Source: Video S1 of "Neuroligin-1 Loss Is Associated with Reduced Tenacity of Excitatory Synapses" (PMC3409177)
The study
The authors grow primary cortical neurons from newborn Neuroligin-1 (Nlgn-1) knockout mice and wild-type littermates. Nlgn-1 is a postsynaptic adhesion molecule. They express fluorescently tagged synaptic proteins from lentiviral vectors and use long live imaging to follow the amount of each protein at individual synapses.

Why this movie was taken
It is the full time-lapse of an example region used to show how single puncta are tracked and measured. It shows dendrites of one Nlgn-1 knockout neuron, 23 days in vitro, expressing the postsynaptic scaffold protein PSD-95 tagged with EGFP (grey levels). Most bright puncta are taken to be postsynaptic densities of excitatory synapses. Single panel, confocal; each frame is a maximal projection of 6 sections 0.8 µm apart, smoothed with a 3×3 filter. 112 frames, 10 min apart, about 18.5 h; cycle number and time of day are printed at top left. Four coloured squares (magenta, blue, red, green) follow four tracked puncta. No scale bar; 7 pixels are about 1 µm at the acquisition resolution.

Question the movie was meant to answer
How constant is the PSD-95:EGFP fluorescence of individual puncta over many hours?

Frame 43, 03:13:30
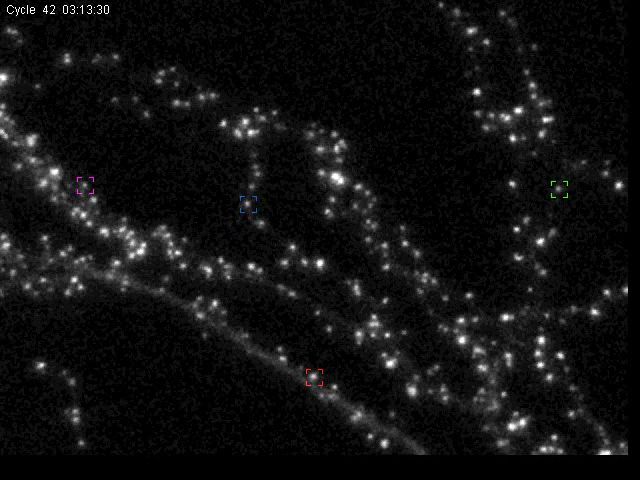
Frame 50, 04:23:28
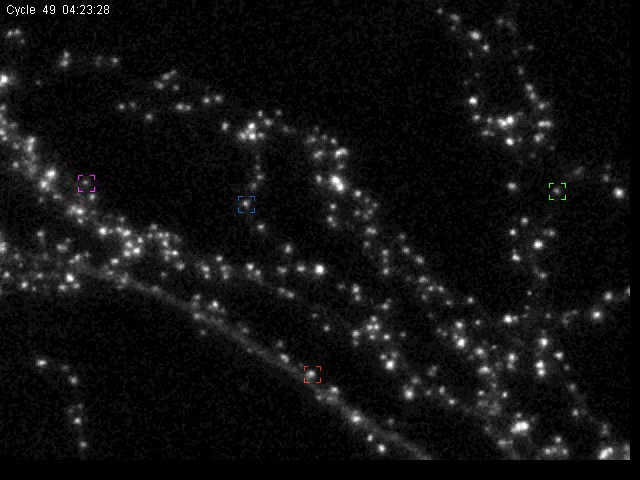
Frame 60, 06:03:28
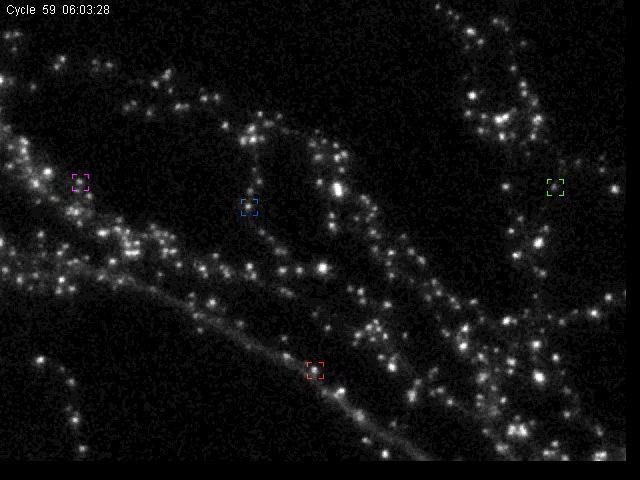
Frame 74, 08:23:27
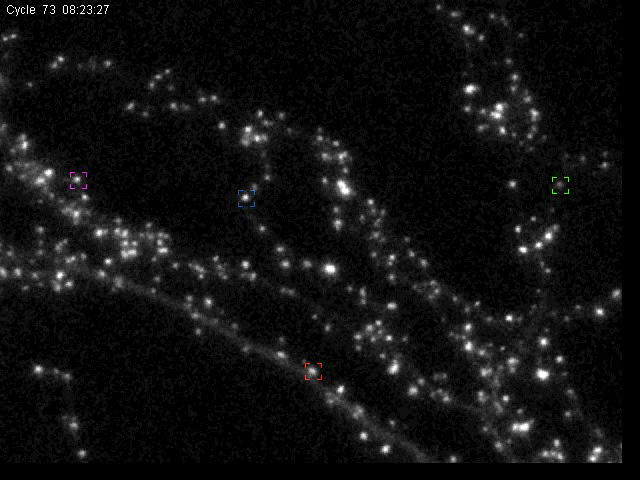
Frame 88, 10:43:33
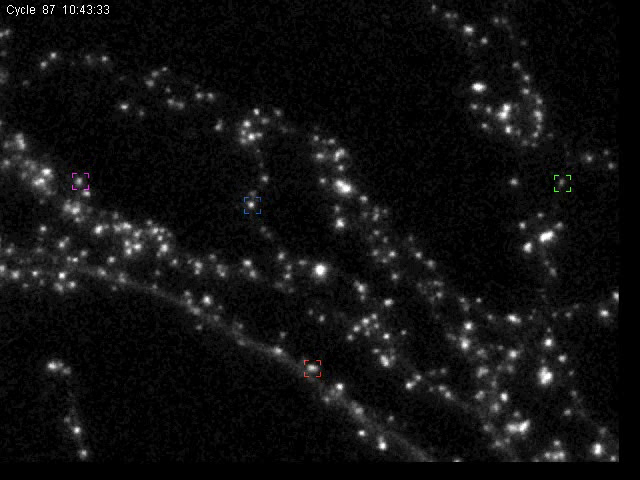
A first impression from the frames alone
One middle-branch site grows into the strongest density in the field and repeatedly shows twin lobes. Frames: the site begins to rise at about 01:30, dominates its row by about 04:00, elongates around frame 92, is compact again by frame 96, and is irregular and intense at the end. The notes record that the whole row nearly doubles, so the visible members overlapping cannot explain the gain. Knowledge: PSD-95 exchanges continuously, and multiplicative size changes can by themselves produce a few very large synapses. Inference: this may be a synapse escaping the usual tendency of large densities to shrink, two densities being assembled side by side on one or two spines, or a non-synaptic aggregate of the tagged protein. A sustained gain lasting many hours with no experimental stimulus is the strongest departure from constancy in the movie.

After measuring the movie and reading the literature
One synapse-like spot steadily triples in brightness
One spot of a tagged synaptic protein holds steady for about five hours and then brightens steadily to about three times its starting level, ending as one of the two brightest in view; at least one other isolated spot does the same, and this lab had already described large, fast-growing spots of this kind.

What this site is, and why it grew, cannot be settled here: there is no presynaptic marker, FRAP, raw section or activity record. My test for a shared starting time across growing puncta came out against a general event.

What is seen is one density that behaves directionally. For about five hours it is an ordinary punctum. It then gains tagged PSD-95 almost linearly to the end, reaching about 3.1 times its starting level. The display clips its core, so this is probably a lower bound; the halo rises 3.4-fold. Clipping may also make the rise look straighter than it is. Field brightness falls slightly and the rest of the row shows no net gain, though it swells and falls midway. No single large step occurs, as capture of a whole bright neighbour would give.

It is not the strongest density for most of the movie. It ranks 49th of 153 at frame 32, 10th at frame 60 and first only at frame 112, within 4% of another site. Nor is it unique: 9 of 134 consistently tracked puncta more than double, this one included. By eye, one other is a clean isolated bright case, and the equally bright one absorbs its neighbours.

The lobes are real but infrequent: clear elongation in 0 of the first 60 frames and 7 of the last 52. A clearly separate satellite is resolved in one frame, 111, and has rejoined ten minutes later. Other puncta are not doubled then. The axis turns by about 18 and 93 degrees in successive frames, which does not suit a fixed pair. A motile spine, a bilobed density seen from changing angles, or movement between sections all fit and are not separated.

The source paper does not box, plot or mention this site in its PSD-95 figures, and it rejects puncta that split or merge. The nearest known result is from the same lab in 2009: especially bright PSD-95 puncta arise during superbursting, 18 of 18 either rising dramatically or seeming to appear anew, with merging and splitting also noted. What remains new is one detailed trace in a knockout neuron.

I read it as enlargement of an existing density, probably a single synapse (65%), in the known upper tail of remodelling. Overlap in depth (20%) and an aggregate (12%) remain. 'Strongest departure from constancy' is too strong, and 'escape' from shrinkage is not shown.

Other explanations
1. Merging or overlap with nearby densities, including ones hidden in depth (about 20%). For: lobes, satellite at frame 111, and one equally bright site (near x=530, y=369 at the start) that does absorb neighbours. Against: smooth rise, visible row neighbours stay separate. Untested in depth.
2. Non-synaptic aggregate of tagged PSD-95 (about 12%). For: outsized, irregular, expressed tag. Against: begins as an ordinary punctum. FRAP not done here.
3. Twin lobes as two stable densities built side by side (about 20% as the account of the lobes). Against: lobed in 7 of 52 late frames and the axis swings by about 18 then 93 degrees in successive frames. A motile spine head, or movement between the six sections of the projection, fits as well and is untested.
4. Display, gain or focus (<3%). Against: field and neighbours do not rise.
5. Escape from the tendency of large densities to shrink. Not shown: rare growing outliers are allowed by stochastic models. In this movie fold change hardly depends on initial brightness (r=-0.10), so the shrinking tendency itself is not evident here.

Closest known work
Nearest: PMC2693930 (Minerbi 2009; passages opened). Same lab and PSD-95:GFP approach, rat cortical culture. Especially bright puncta appear with superbursting; 18 of 18 tracked back either rose dramatically at its onset or seemed to appear de novo (Fig. S6, read in text, not viewed). Lateral movement, merging and splitting also noted. Same: large densities growing over hours with no applied stimulus. Different: activity was recorded, rat rather than knockout mouse. Left as new: only one well-sampled trace with a near-linear 13 h gain in a Nlgn-1 knockout neuron, with an occasional satellite.
PMC4183425 (Statman 2014; passages opened): Kesten model with rare large excursions; no site like this in the passages read.
PMC8903838 (in vivo STED; passages opened): PSD95 on large spines is often perforated or clustered and reshapes within hours, at a scale below the 1.5 um seen here.
PMC7509412 (passages opened): spines with several PSD-95 puncta; cites multi-innervated spines induced by PSD-95 expression.
PMC5546711: abstract opening only.

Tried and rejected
First backward tracker lost the site and gave false sums; replaced by a drift-corrected tracker checked by eye. Whole-field doubling as the cause of the lobes: rejected. Gain or focus drift: rejected. Transfer from row neighbours: no net loss in the row. 'Strongest in the field': only at the very end and nearly tied. Shared onset of growers: not supported; 17 growers spread over frames 1-70, and two of the leading four are not clean. Only 134 of 263 starting puncta gave consistent tracks, so the grower fraction is for that subset. Literature searches found nothing closer on live splitting of densities.

